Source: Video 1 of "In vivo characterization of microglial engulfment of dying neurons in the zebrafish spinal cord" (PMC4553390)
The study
The authors aim a 405 nm (UV) laser at the cell body of single spinal neurons in living, anaesthetised zebrafish larvae (2-5 days old), film the neurons afterwards by confocal microscopy, and study how microglia behave in the spinal cord.

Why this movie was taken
It is part of the basic description of the laser method, before microglia are imaged. Only neurons are labelled: GFP (green) fills spinal motor neurons, showing cell bodies and axons; the line is most likely cmet:GFP, as in the matching figure. The laser was aimed at the soma of one GFP-positive neuron; the target is not marked in the frames shown, and whether the first frame precedes the laser is not stated. Single panel, 19 frames, 5 min apart, 90 min in all. Images in this study are usually maximum projections of 10-15 confocal planes. Scale bar 20 µm (printed in the first frame).

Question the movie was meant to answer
After the laser is aimed at one neuron's soma, does GFP signal or shape change in its soma and axon, where and when, and do neighbouring neurons change?

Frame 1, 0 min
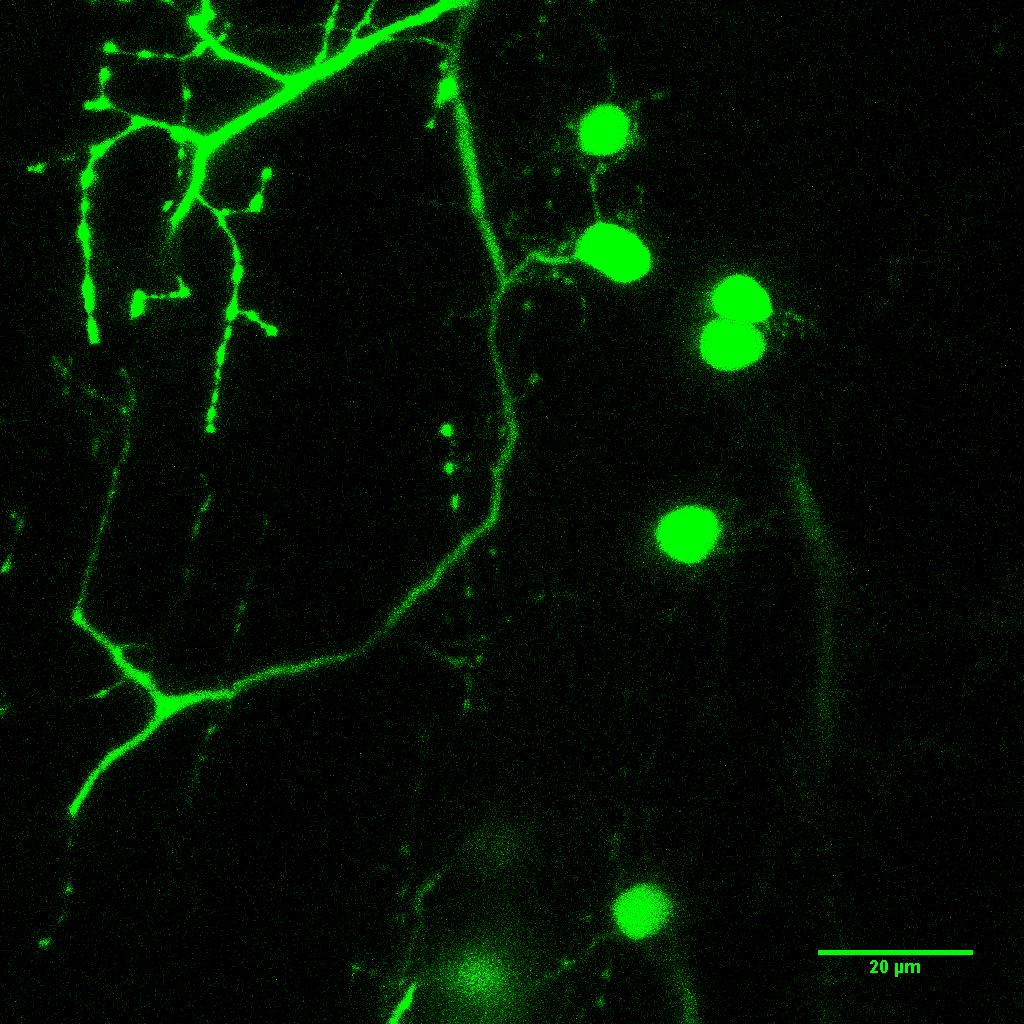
These are spinal motor neurons in a living zebrafish larva, the cells that carry commands from the cord to trunk muscle. Each soma makes the proteins and membrane its axon needs, and axonal transport carries them outward. Cytosolic GFP fills the whole cell, so it reports shape, continuity and whether the membrane still holds its contents. A 405 nm laser aimed at one soma tests whether injury there stays local or spreads down the axon, and whether neighbours are spared. A leaking membrane should empty the soma of GFP quickly, whereas programmed death should round, shrink or fragment it more slowly; bleaching alone could dim GFP without killing the cell.

At present the neurons look intact. Six bright somata are smooth-edged, and the oval one sends out a short process that joins a long, unbroken fibre, with fine, probably dendritic twigs nearby. That fibre runs to a fork on one side and toward a thick, branching arbor on the other, though a projection cannot prove they all belong to one cell. The beads along the arbor's terminal branches are probably synaptic varicosities, but early degeneration can look similar, so they serve as the baseline. Most somata appear saturated, which could hide a modest early loss of GFP. Nothing here identifies the target or shows whether it has already been irradiated.

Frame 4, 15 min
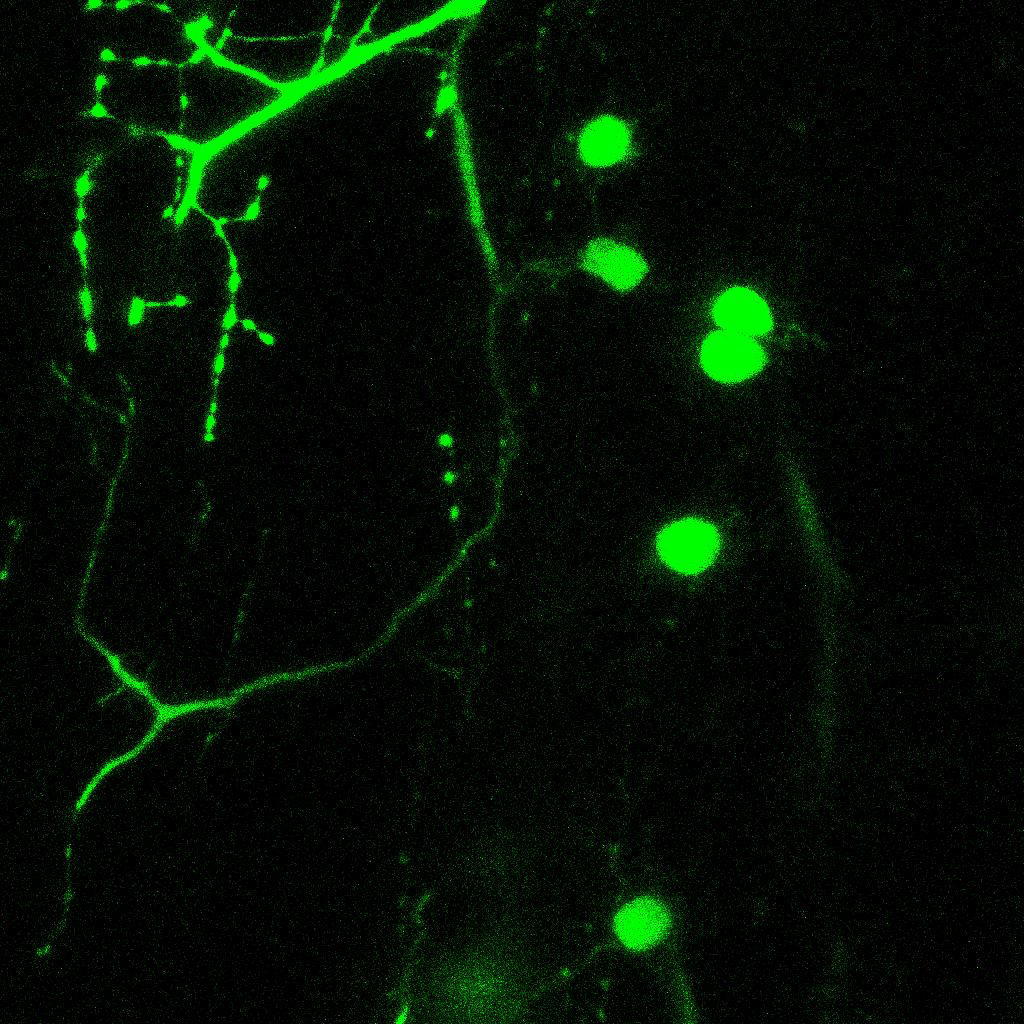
The oval motor neuron is the only soma to change, so it is very probably the laser's target, with the first frame recorded before irradiation. Its GFP falls by at least half by 5 min while its outline persists. Its joining process and the axon running to the fork fade too, so these probably belong to one cell. The fibre from the junction to the thick arbor hardly dims, so it more likely belongs to a neighbour. The soma then regains much of its signal at 10 and 15 min. One-way leakage through a ruptured membrane would not do that, so the 405 nm light probably bleached much of its GFP. Unbleached GFP may be diffusing back from the neurites, which fits the continued fading of part of the axon while the soma and its process brighten; new synthesis would be slow for this.

Bleaching need not be the whole story: from 5 to 15 min the soma becomes more angular and its profile shrinks by nearly a fifth, with GFP concentrated on the side away from its process. Early condensation could add to the brightening, but the soma's total signal nearly doubles, which is too much for that shrinkage alone. The axon is dim but still traceable to its fork, without clear fragmentation. Neighbouring somata stay bright and smooth, so the injury appears confined to one cell.

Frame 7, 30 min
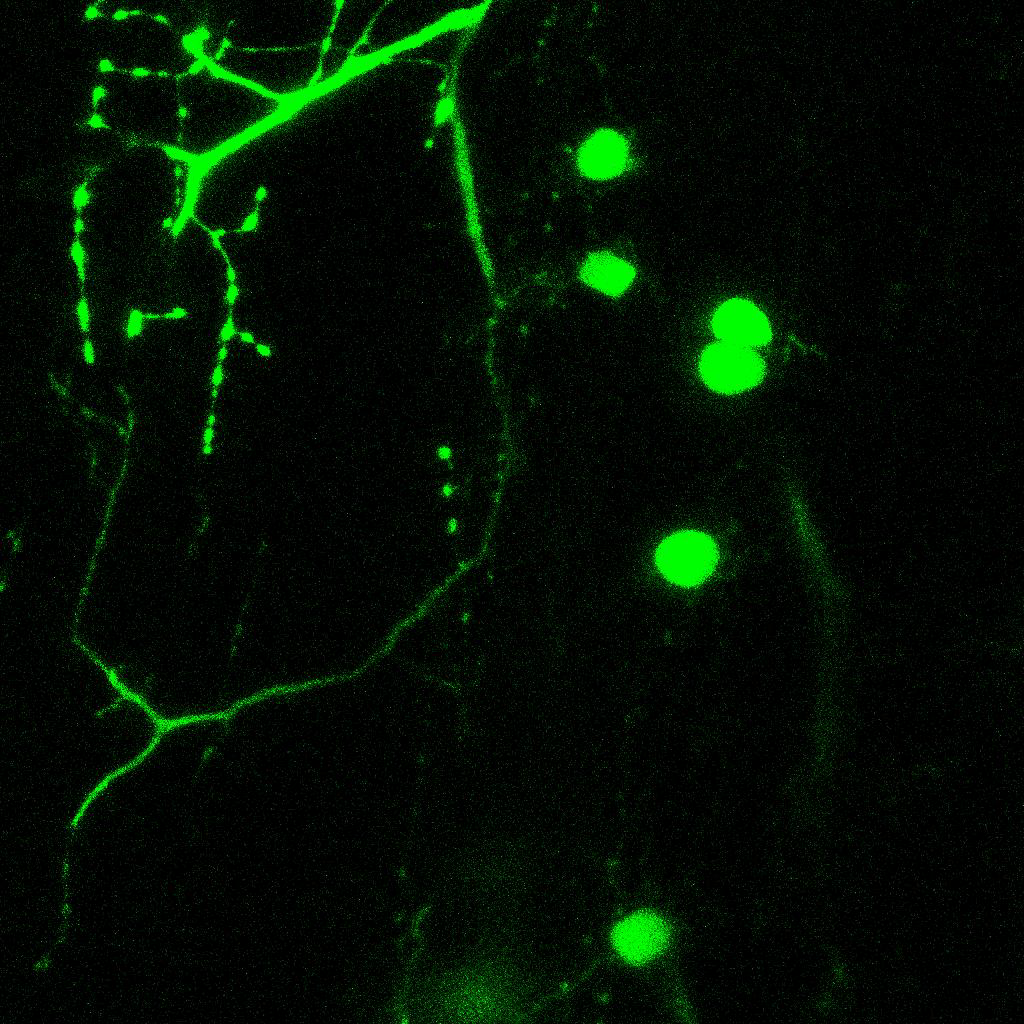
The injured motor neuron is now shrinking, and its axon begins to bead close to the soma. The soma's profile loses nearly a fifth of its area between 15 and 30 min and becomes more angular, while neighbours keep their size. Its GFP brightens until about 20 to 25 min and then levels off, although the brightest parts reach the display ceiling. The cytoplasm is probably condensing inside a membrane that still holds protein; late refilling with unbleached GFP may add signal but should not shrink the cell. Loss of water and ions, as in early apoptosis, would fit, but no death marker is present.

The joining process looks increasingly granular, but it remains traceable to the junction and is no fainter than at 15 min, so the soma has not visibly lost its link to the axon. Just beyond the junction, the axon gathers its GFP into small beads at 25 and 30 min. Local cytoskeletal breakdown or stalled transport is likely, since swellings form where cargo and cytoplasm collect. Farther out, the axon still runs continuously to its fork, so structural damage is most evident near the soma. Neighbouring somata and the arbor are essentially unchanged, which argues against general phototoxicity.

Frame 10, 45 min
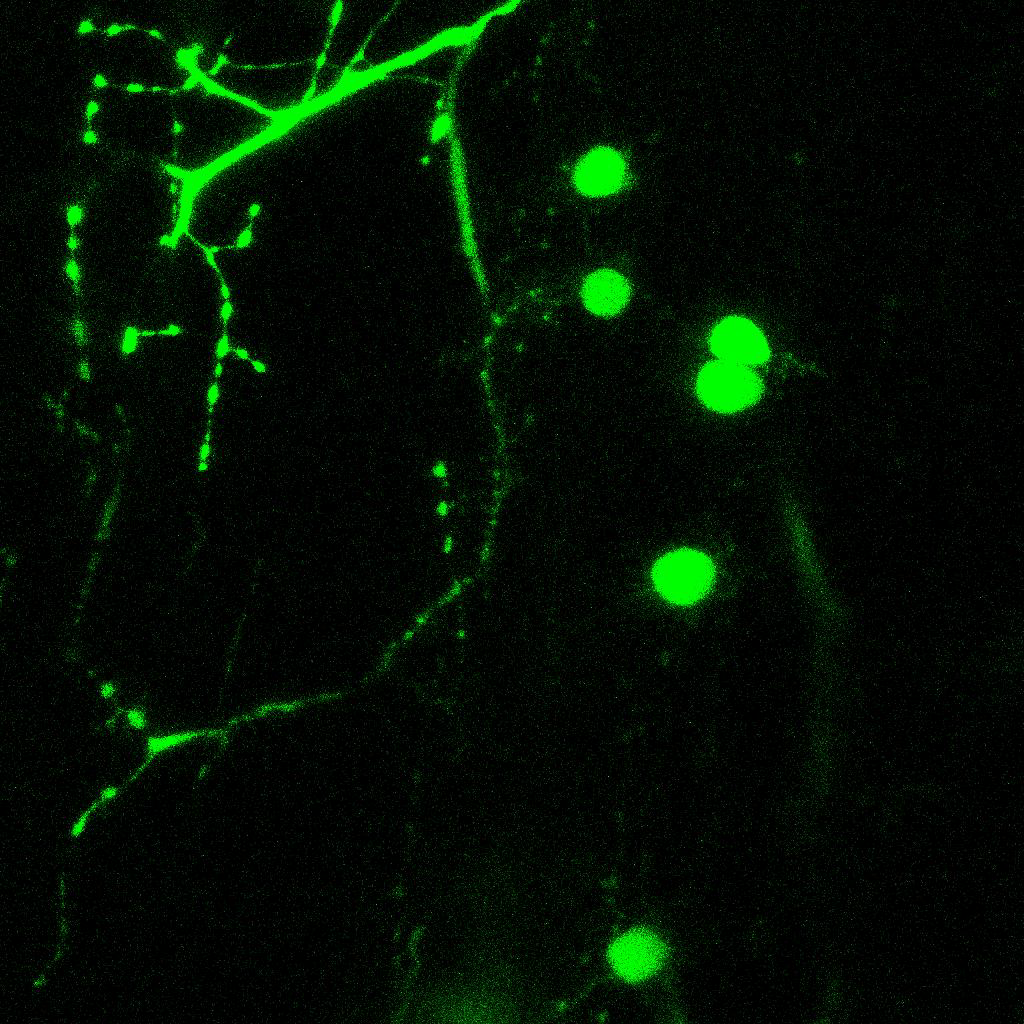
The injured motor neuron's degeneration spreads from the near axon outward, then reaches the distal axon abruptly. At 35 and 40 min beads extend along the stretch from the junction toward the axon's bend, while the axon around the fork stays continuous and the soma stays compact and angular. Within the next 5 min the soma rounds up and dims slightly, both branches beyond the fork break into swellings separated by thin or empty gaps, and the stretch leading to the fork becomes beaded. Slow beading near the soma followed by sudden distal collapse suggests that local damage turns into a cell-wide failure, probably energy loss and calcium entry activating proteases that cut the cytoskeleton; without its support, the soma would round and the axon bead. The soma's profile grows by only about 5%, so any swelling is slight; the dimming could also be early leakage, but most GFP is still held, so the soma has not burst.

The fibre between the soma's junction and the thick arbor stays smooth and bright, as expected if it belongs to another neuron, although later degeneration of the same cell is not excluded. Neighbouring somata are unchanged. One arbor branch dims at 45 min, which may be a focal shift.

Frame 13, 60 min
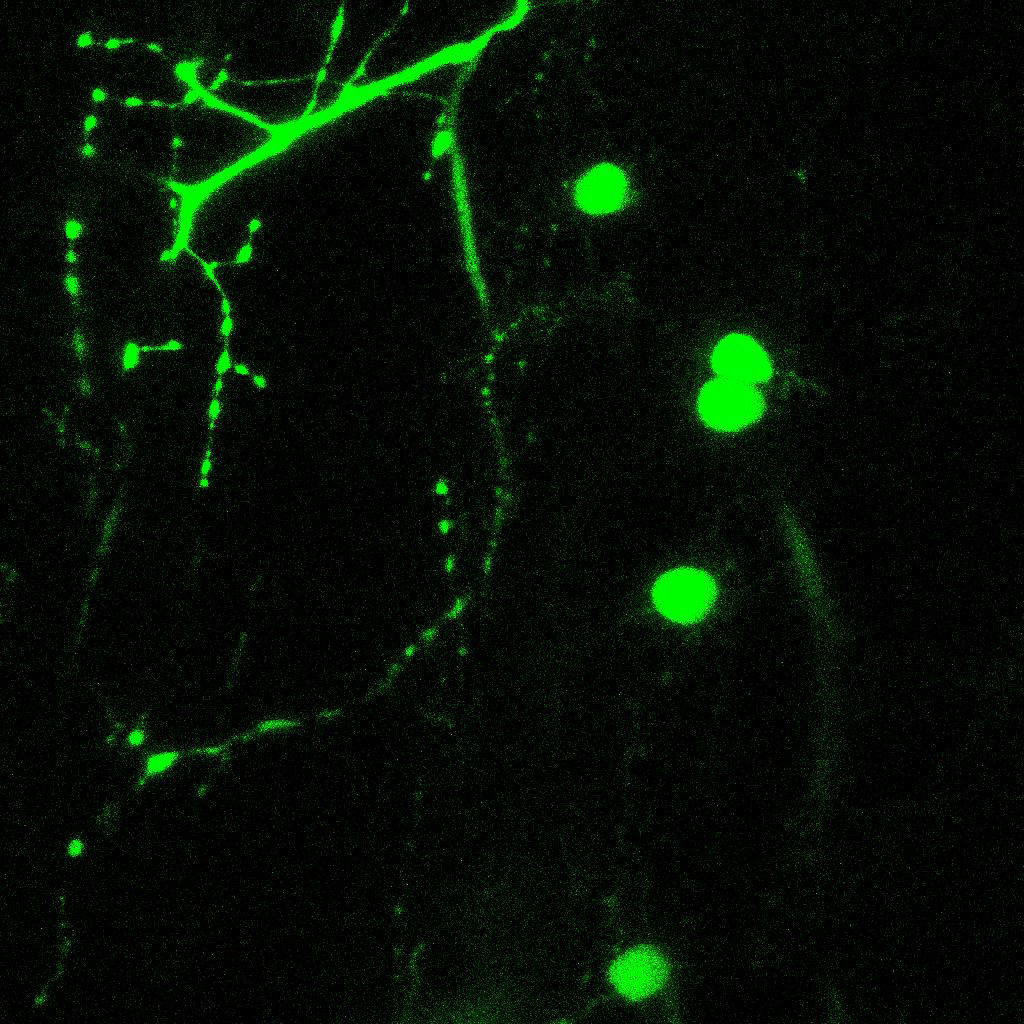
The injured motor neuron's soma has lost its contents: it still holds most of its GFP at 45 min but is gone by 50 min and does not return. Loss this fast, with neighbouring somata unchanged, points to membrane rupture letting cytosolic GFP escape. The rounding and dimming at 45 min were therefore probably the prelude, with a shrunken cell swelling slightly before it lysed. Removal by an unlabelled microglia is possible, but no GFP-filled body is seen moving away. The faint granular haze left behind persists to 60 min, so it is more likely membrane remnants or dendrites than free GFP.

The axon outlasts its soma, so parts of it are probably sealed. Its proximal stretch becomes more clearly beaded. The fork draws in and thickens into a swelling that has parted from both branches beyond it but still joins the incoming axon by a thin strand at 60 min. Individual swellings on those branches vanish by 50 min, and one leaves a faint patch in place by 55 min, which suggests local rupture rather than transport away. The smooth fibre toward the thick arbor survives, strengthening the case that it belongs to another neuron. One arbor branch dims and blurs at 50 min, then partly recovers by 60 min, which fits a depth shift rather than degeneration.

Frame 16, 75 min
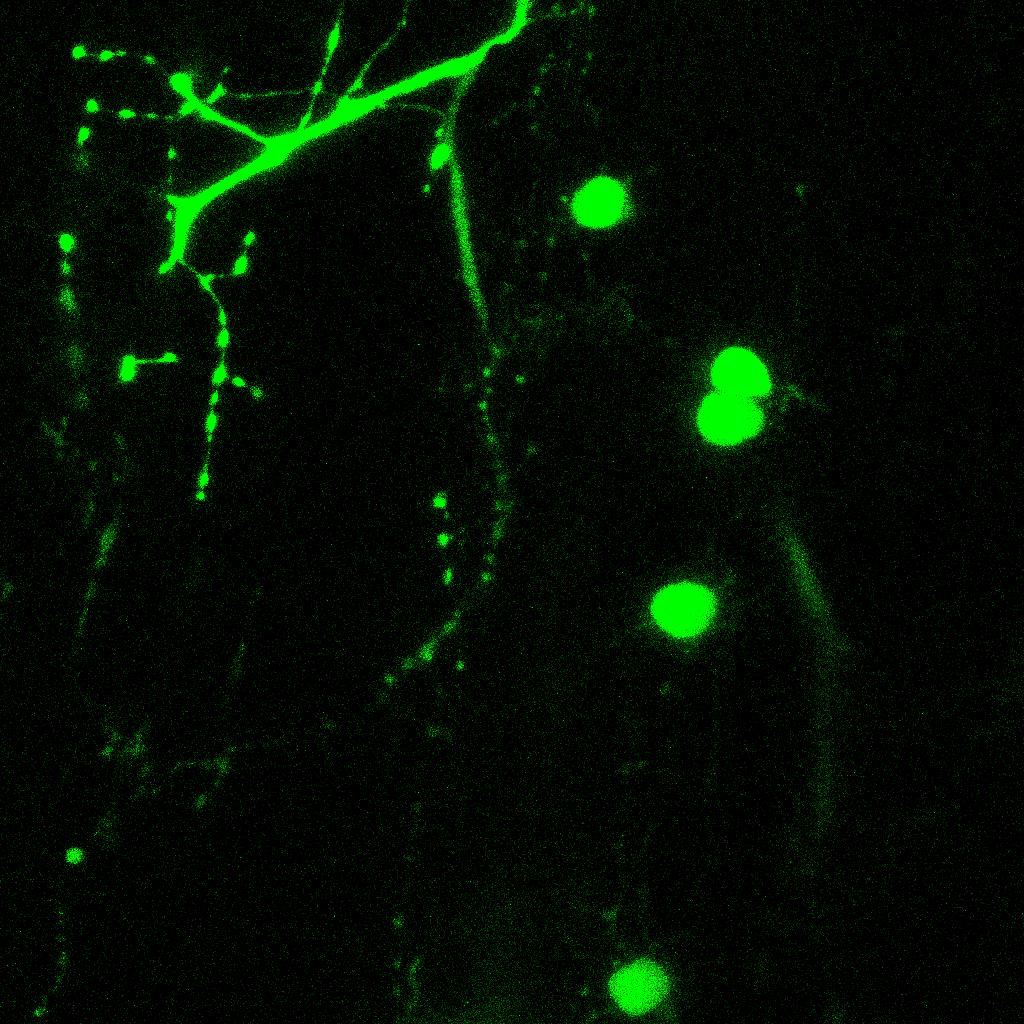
The dead motor neuron's distal axon is now losing its GFP piece by piece. The largest swelling, at the former fork, vanishes by 65 min. The stretch leading to it pinches into round, isolated beads by 70 min, and the beads nearest the former fork are gone by 75 min, leaving faint remnants and one surviving bead farther out. Thin strands probably round up into sealed compartments once their cytoskeleton fails, then each loses its contents by rupture or by uptake into unlabelled phagocytes, which these frames cannot separate. The staggered losses beside persistent remnants argue against a simple focus shift, as does the neighbouring arbor branch, which regains signal at 75 min while these beads disappear.

Small beads nearer the soma persist while larger distal ones disappear, so this clearance is not a wave spreading outward from the cell body, even though the beading began there. The soma's former process fades further into haze. When zebrafish lateral-line axons are cut, the detached part stays intact for about three hours, and a similar delay is reported for spinal motor neurons (PMC3780720); this faster collapse fits cell-wide death better. Neighbouring somata, the main arbor and the smooth fibre remain in place, so injury still appears confined to one neuron.

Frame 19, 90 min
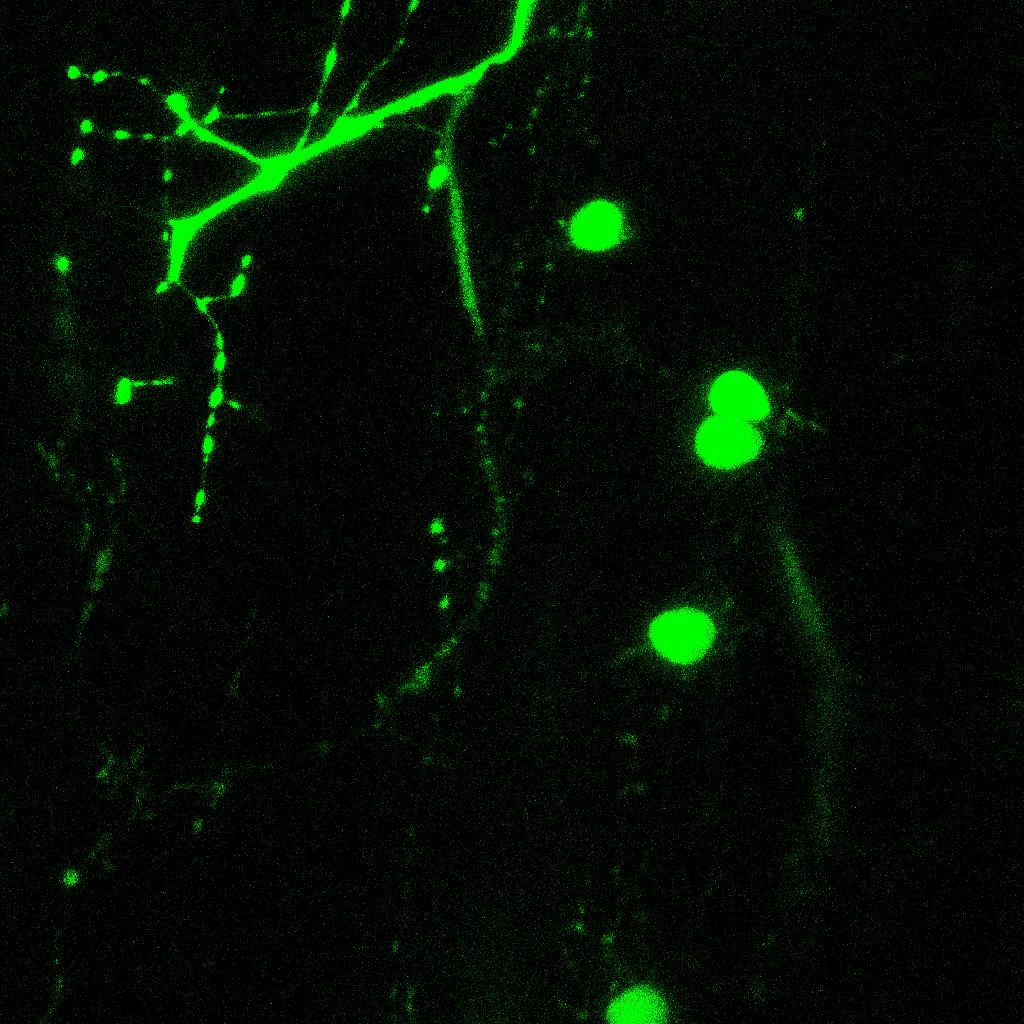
The injured motor neuron has passed its phase of rapid collapse, and what remains is sparse debris. Most beads along its former axon persist at similar spacing, probably as sealed fragments or membrane remnants, though those nearest the junction fade and the haze left by its soma and process thins further. The surviving distal bead dims at 85 min but brightens again by 90 min. Parts of the neighbouring arbor and the smooth fibre also dim at 85 min, so a depth shift is likely and such brief dimming cannot be counted as degeneration. Clearance by phagocytes may take longer than this movie lasts.

The smooth fibre still ends abruptly near the beaded remains. Its visible tip shortens and lengthens as its brightness rises and falls, so retraction of a stump is not supported. Because it also kept its GFP when the target's own axon dimmed, it is probably a neighbour's process leaving the imaged volume, although a sealed stump cannot be fully excluded. Neighbouring somata keep their GFP and shape to the end. Over 90 min, the clear damage thus stays confined to one neuron: early GFP loss, soma shrinkage, axon beading that begins near the soma, then soma loss and patchy disappearance of axon fragments.

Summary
A motor neuron's axon depends on its soma for supplies, and cytosolic GFP reports the cell's continuity and whether its membrane holds its contents. The oval motor neuron is intact at 0 min. By 5 min its soma and axon dim, then the soma's total signal nearly doubles by 15 min, more than its shrinkage can explain, so much of the first loss was probably bleaching. From 5 to 40 min the soma's profile shrinks by about a third and becomes angular; its brightening levels off by about 25 min. This suggests cytoplasmic condensation. Its joining process becomes granular but stays traceable. The axon beads first near the soma, from about 25 min, while the distal axon stays continuous to 40 min. Between 40 and 45 min the soma rounds up and the axon breaks up on both sides of its fork, probably a cell-wide failure of energy supply and calcium control. The soma has lost its GFP by 50 min, most likely through membrane rupture. Axon fragments outlast it and disappear unevenly from 50 to 75 min. Sparse beads remain at 90 min, while neighbouring somata stay bright and smooth.

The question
The movie answers this largely. Soma and axon clearly both change: GFP drops at 5 min and partly recovers by 15 min, the soma shrinks steadily to 40 min, beads form near the soma from about 25 min, the distal axon and soma change together at 45 min, the soma is gone at 50 min, and the distal axon is largely lost by 75 min. Neighbouring somata keep their shape and GFP to 90 min, although saturation could hide modest dimming. Neighbours' fine processes are less certain, because depth drift also alters them. The target is inferred from its response, and there is no unirradiated control. GFP alone cannot establish the type of death or separate rupture from engulfment.

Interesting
First, the soma shrinks for about 35 min, then rounds and empties within 10 min, as the distal axon breaks up. This could be apoptosis-like shrinkage ending in lysis. A companion movie from this study shows another targeted neuron whose soma also dims and then recovers; annexin V appears on it by about 12 min and on its beading axon from about 60 min. This supports early loss of membrane asymmetry, but annexin V also binds inside ruptured cells. I am confident of the sequence here but not the mechanism. A membrane-impermeant dye with calcium and ATP sensors would separate shrinkage from rupture, and Sarm1 mutants would test the axonal programme.

Second, the smooth fibre ends sharply near the target's former junction. It kept its GFP when the target's axon dimmed, and its tip shifts as focus changes, so I favour a neighbour's process over a retracting stump, with moderate confidence. Labelling single neurons in different colours and taking deeper stacks would decide.

Third, one beaded branch of the neighbouring arbor fades from about 45 min while adjacent branches stay bright. It blurs as it dims and partly recovers at 60 and 75 min, so drift is likelier than injury, but local damage is not excluded. Full-depth stacks, a membrane label and sham-irradiated larvae would separate these.

